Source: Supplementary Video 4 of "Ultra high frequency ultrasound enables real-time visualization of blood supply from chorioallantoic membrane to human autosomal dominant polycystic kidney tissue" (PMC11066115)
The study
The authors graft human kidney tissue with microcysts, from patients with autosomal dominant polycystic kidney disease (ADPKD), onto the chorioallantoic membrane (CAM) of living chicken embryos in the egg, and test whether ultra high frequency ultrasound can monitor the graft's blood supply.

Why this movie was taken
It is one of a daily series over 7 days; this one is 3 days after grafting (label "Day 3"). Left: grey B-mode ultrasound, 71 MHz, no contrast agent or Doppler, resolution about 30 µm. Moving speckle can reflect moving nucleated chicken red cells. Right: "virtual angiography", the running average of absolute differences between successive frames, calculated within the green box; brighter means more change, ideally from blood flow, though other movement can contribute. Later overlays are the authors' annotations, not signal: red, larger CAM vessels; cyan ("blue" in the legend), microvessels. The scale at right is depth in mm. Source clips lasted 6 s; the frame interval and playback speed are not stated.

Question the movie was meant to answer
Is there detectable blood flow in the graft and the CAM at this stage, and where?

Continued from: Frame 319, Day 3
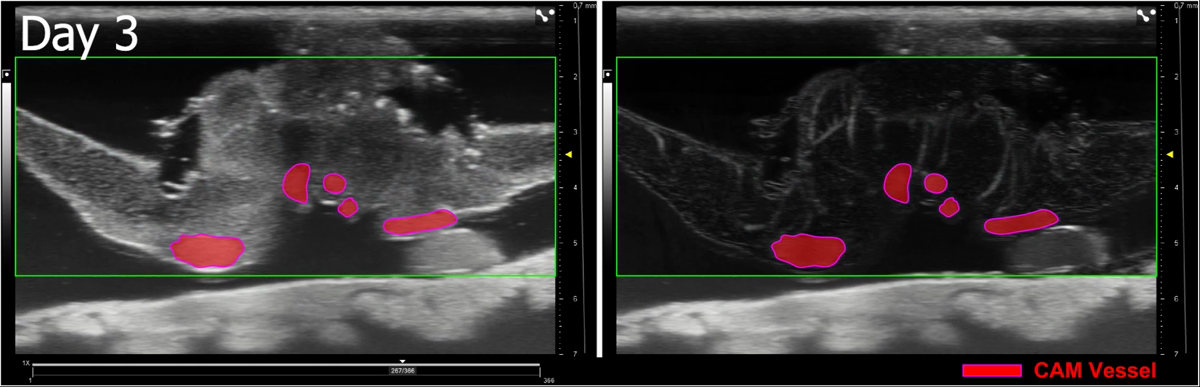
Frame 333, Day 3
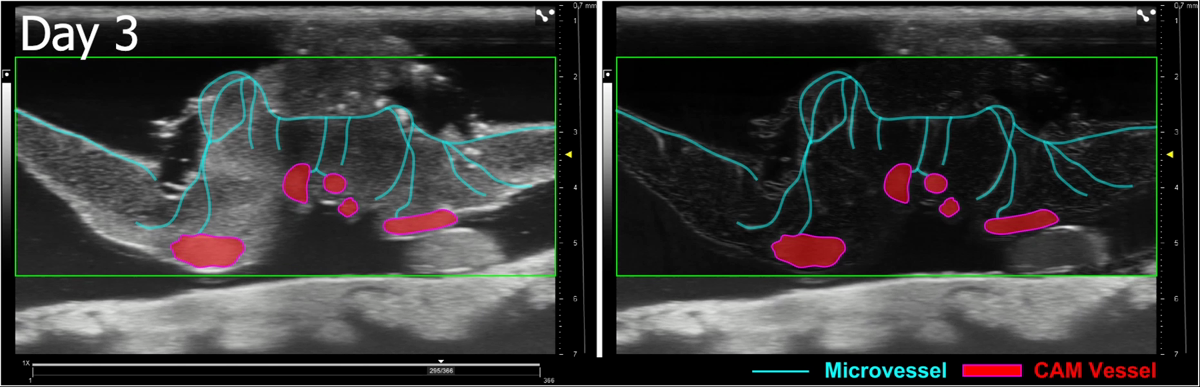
The chick's circulation shows no visible change: the motion map is already finished, and the authors' microvessel tracing simply returns over it. The tracing does sort strong evidence from weak. In the raised shoulder, an oblique path links steeper ones, and both the link and its neighbours are distinct in the motion signal. This suggests an interconnected network, in which blood could take alternative routes. By contrast, the branches fanning into the CAM beyond the curved vessels follow only diffuse, grainy signal, so flow along those exact courses is less certain.

The curved vessels opposite are drawn crossing. They may join there, or merely overlap within the thickness of the ultrasound slice; an artery and vein running close together could look the same.

One refinement: a short, faint traced branch descends into the upper part of the quiet core, so only its deeper part lacks a marked vessel. "Microvessel" here does not specify chick or human origin, and perfusion of the granular cap remains unproven.

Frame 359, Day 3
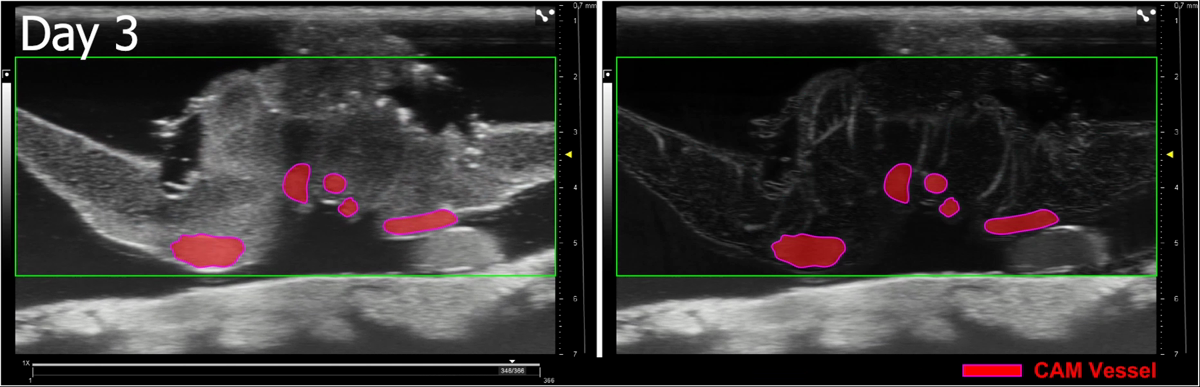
The chick's circulation shows no visible change: the motion map is finished, and the microvessel tracing simply lifts from it again. On the side with the elongated CAM vessel, the strongest curved path bends inward and fades before reaching any large vessel. The separate branch drawn into the elongated vessel has much weaker signal, so that join is as uncertain as the one to the broad vessel. The stub drawn into the upper quiet core also rests on only a faint, short streak.

Signal strength should be compared cautiously. Tissue beneath the granular cap looks darker, probably because the cap attenuates ultrasound, and weaker echoes yield smaller differences. The dim steep paths there need not carry slower blood than those in the raised shoulder. In contrast, much of the quiet core beside the shoulder is strongly echogenic, so shadowing explains its quietness poorly. Apart from one faint untraced oblique path and a few isolated foci, its speckle is almost as steady as in ordinary CAM stroma, so it probably holds few large or fast microvessels in this section, though slow capillary flow remains possible.

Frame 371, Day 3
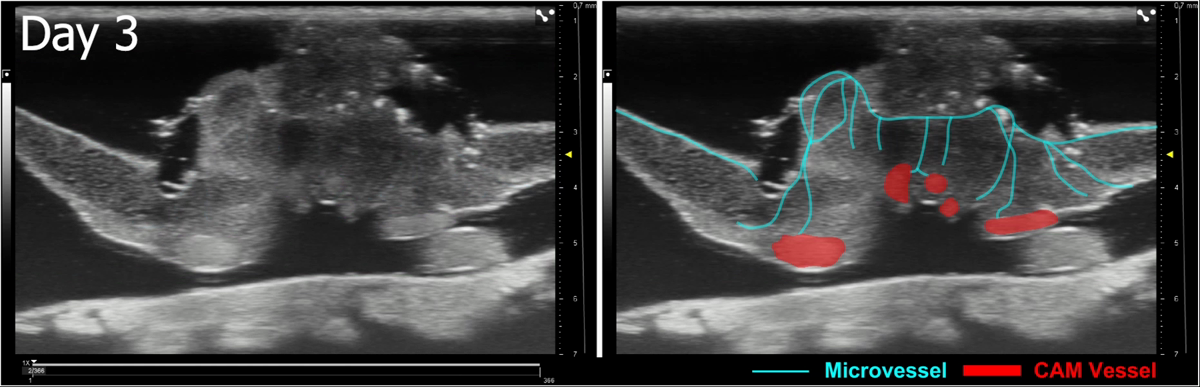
The chick's circulation shows no visible change. The grey clip has restarted, and the traced vessels now lie over grey anatomy instead of the motion map, so each can be checked against the tissue it crosses. In the raised shoulder, the inner paths cross fairly even tissue with no matching strong edge, so wall or surface jitter explains their signal poorly and blood flow remains the best reading. The line along the sloping CAM and the shoulder's outermost arc instead follow tissue surfaces, where slight movement also makes differences, so they are weaker evidence of vessels.

Below the shoulder, the limb curving away from the broad vessel had a faint but fairly continuous motion signal ending in a brighter streak, more than the limb drawn into that vessel. The shoulder network may therefore connect to CAM vessels outside this section.

No traced path enters the granular cap, so perfusion of the kidney itself remains undemonstrated here.

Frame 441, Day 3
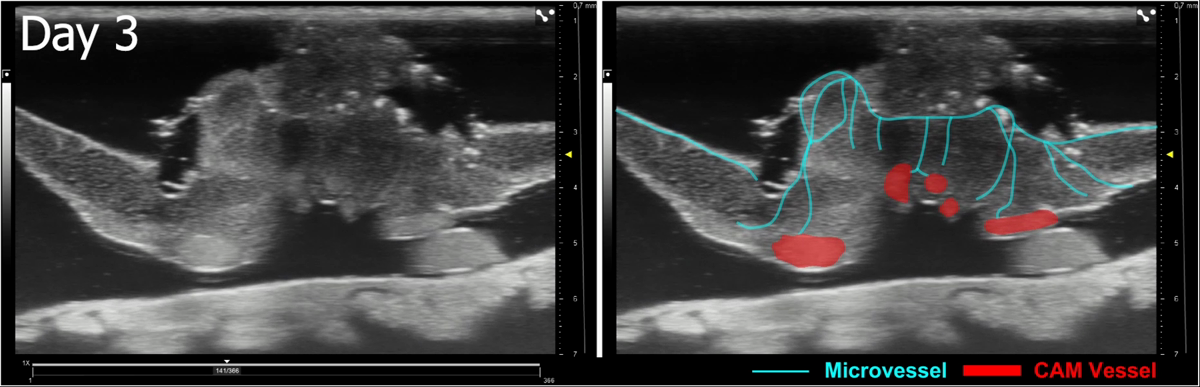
The tissue beneath the fluid, probably embryonic or extraembryonic, keeps pulsing with what is probably the chick's heartbeat. Over these 139 grey frames, roughly 2.3 s if the clip spans 6 s, it rocks through about seven regular cycles of 0.35 s. A small cleft within it comes and goes with the same rhythm, and the lumps on its lower margin shift back and forth together with it, so these are repeated phases of one beat rather than a slow opening.

The rimmed body does not stay still as the tissue moves: its upper and lower walls bob together by nearly 50 µm in step with the surface beneath, and it also slides sideways by something under 0.1 mm. No lasting gap opens between the two. Its diameter hardly changes, so the pulse displaces it more than it distends it. Its interior speckle is replaced far faster than that of the rocking tissue, which makes an unmarked, blood-filled vessel the best reading, though its connection is not visible.

The CAM and tissue mass sway in the same rhythm by only about 20 µm, so the traced paths stay over the same landmarks. The replay shows nothing new about kidney perfusion.

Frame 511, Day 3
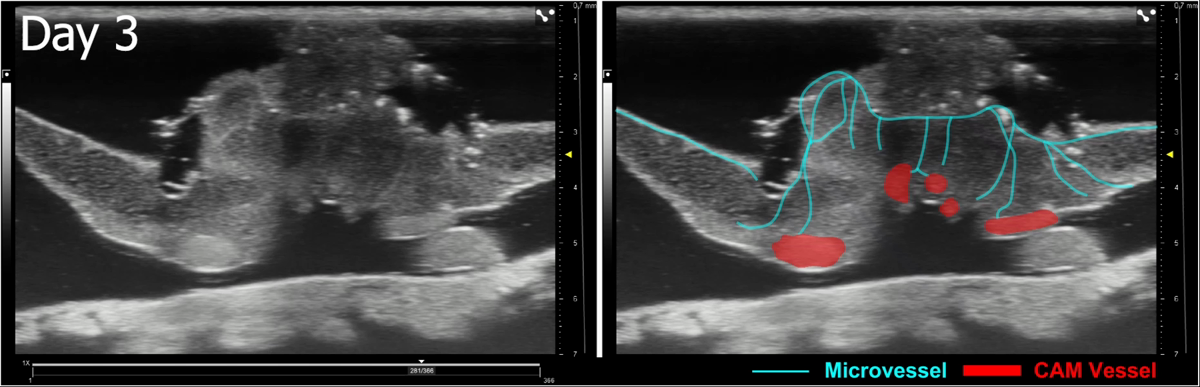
The chick's heart probably keeps beating at the same steady rate, and the tissue beneath the fluid keeps moving with it. If the clip spans 6 s, about 2.3 s and between six and seven cycles pass here. Within each cycle the small cleft shifts and changes contrast, the notch in the lower margin opens and fills, and the upper surface rises and falls by roughly 40 µm; then all three return. Neither the cleft nor the margin changes lastingly, so no slow contraction is needed to explain them.

The rimmed body bobs with this tissue by about 35 µm, while the CAM and tissue mass sway less. Its speckle nevertheless keeps being replaced inside a nearly constant outline, as expected if it carries blood, whereas the tissue below carries its own speckle along.

Small echoes change position in the probable allantoic fluid beside it. They may be suspended particles stirred by this pulsation, a reminder that motion signal outside tissue need not mean blood flow.

The microvessel tracing is unchanged and adds no evidence of kidney perfusion.

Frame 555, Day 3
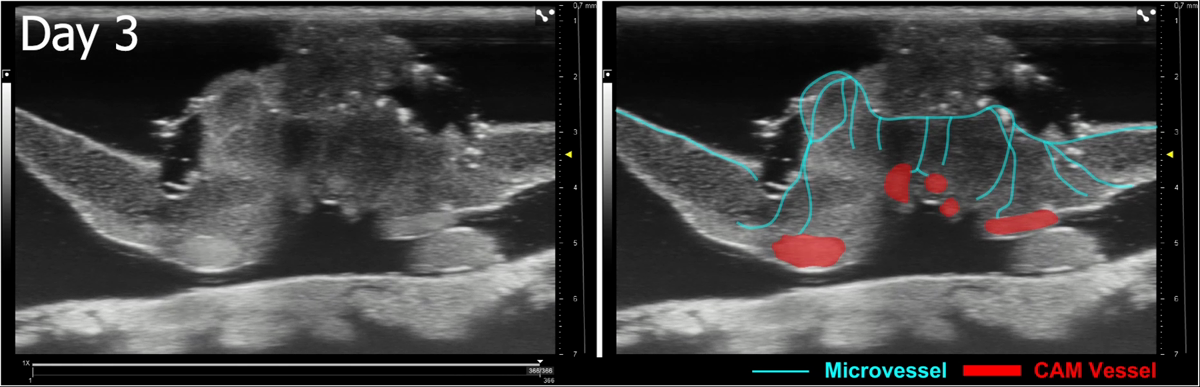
The embryo-side tissue keeps moving beneath the fluid, probably with the heartbeat, while the CAM and tissue mass sway much less. Its notched lower margin fills in, returns to its earlier shape and fills again; over about 85 grey frames, roughly 1.4 s if the clip spans 6 s, this is about four cycles of the regular 0.35 s rhythm. A heartbeat alone can account for it.

A small echo in the probable allantoic fluid sinks by roughly 0.3–0.4 mm, bobbing slightly as it goes, consistent with a suspended particle settling through fluid that the pulse rocks.

The unmarked rimmed body bobs with the tissue beneath it by about 40 µm while its inner speckle is replaced, so it probably carries blood.

The clip ends with flow well supported in the chick's large CAM vessels and probable in microvessels beneath and beside the granular cap. Inside the cap, away from strong echoes, the speckle stays as steady as in ordinary CAM stroma, so perfusion of the kidney itself remains undemonstrated.

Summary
The chick embryo's heart drives blood through large CAM vessels, whose fine branches bring it toward the grafted human ADPKD kidney; diffusion alone cannot sustain a millimetre-scale graft. Everything shown is day 3; seconds assume 366 frames span 6 s.

The motion map starts blank. Within about 0.05 s, change fills several large vessels and gathers along fine paths. These paths hold their place as random flicker fades, as expected of moving nucleated red cells, and the grey clip shows no lull in them up to its end. Replays over the finished map add only annotation: five CAM vessels about 0.3–0.6 mm across their short axes, then a branching network along the upper CAM. Throughout, the deeper tissue rocks every 0.35 s (about 170 per minute), probably with the heartbeat; the CAM and graft sway in the same rhythm by only about 20 µm. The paths stand out even when this shared sway is discounted, so bulk motion explains them poorly. The granular cap, probably the kidney graft, contains no traced vessel.

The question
Partly. Flow is well supported in the chick's large CAM vessels and probable in microvessels beneath and beside the cap, strongest in the raised shoulder, the curved paths opposite and the two steep central paths. The first pass from 2/366 shows these signals appear and persist; the finished map, as at 27/366 and 163/366, shows them without annotation. Overlays at 295/366 and 366/366 locate them but are the authors' interpretation. Flow in the kidney itself is not demonstrated: the CAM–graft boundary is uncertain, the cap's speckle is as steady as ordinary CAM stroma apart from jitter at strong echoes, and its top lies outside the analysed box. Slow capillary flow could go undetected.

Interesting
1. Microvessels crowd beneath and beside the cap, whereas the sloping CAM on the shoulder side has mainly a surface line. The graft may attract chick vessels, but folding or existing anatomy could explain this (low confidence). Compare daily 3D scans with sham-grafted CAMs, then stain sections with chick- and human-specific endothelial markers.

2. The quiet core beside the shoulder exceeds a millimetre, and much of it is echogenic, so shadowing explains its quietness poorly. It is crossed by one faint oblique path, at least 0.6 mm long, that the authors did not trace and that may be a small vessel (moderate confidence). The rest may be hypoxic or supplied by undetectable capillaries (low confidence on oxygenation). Inject fluorescent dextran and pimonidazole, then section the tissue.

3. The unmarked rimmed body is probably another large blood-filled vessel, perhaps outside the CAM (moderate confidence). Its inner speckle is replaced as fast as in the marked vessels, unlike the deeper tissue, whose speckle moves along intact. It rides on that tissue, bobbing by about 40 µm per beat with almost no change in diameter. Doppler, contrast agent and adjacent sections would test this; simultaneous ECG would confirm that the 0.35 s rhythm is cardiac.

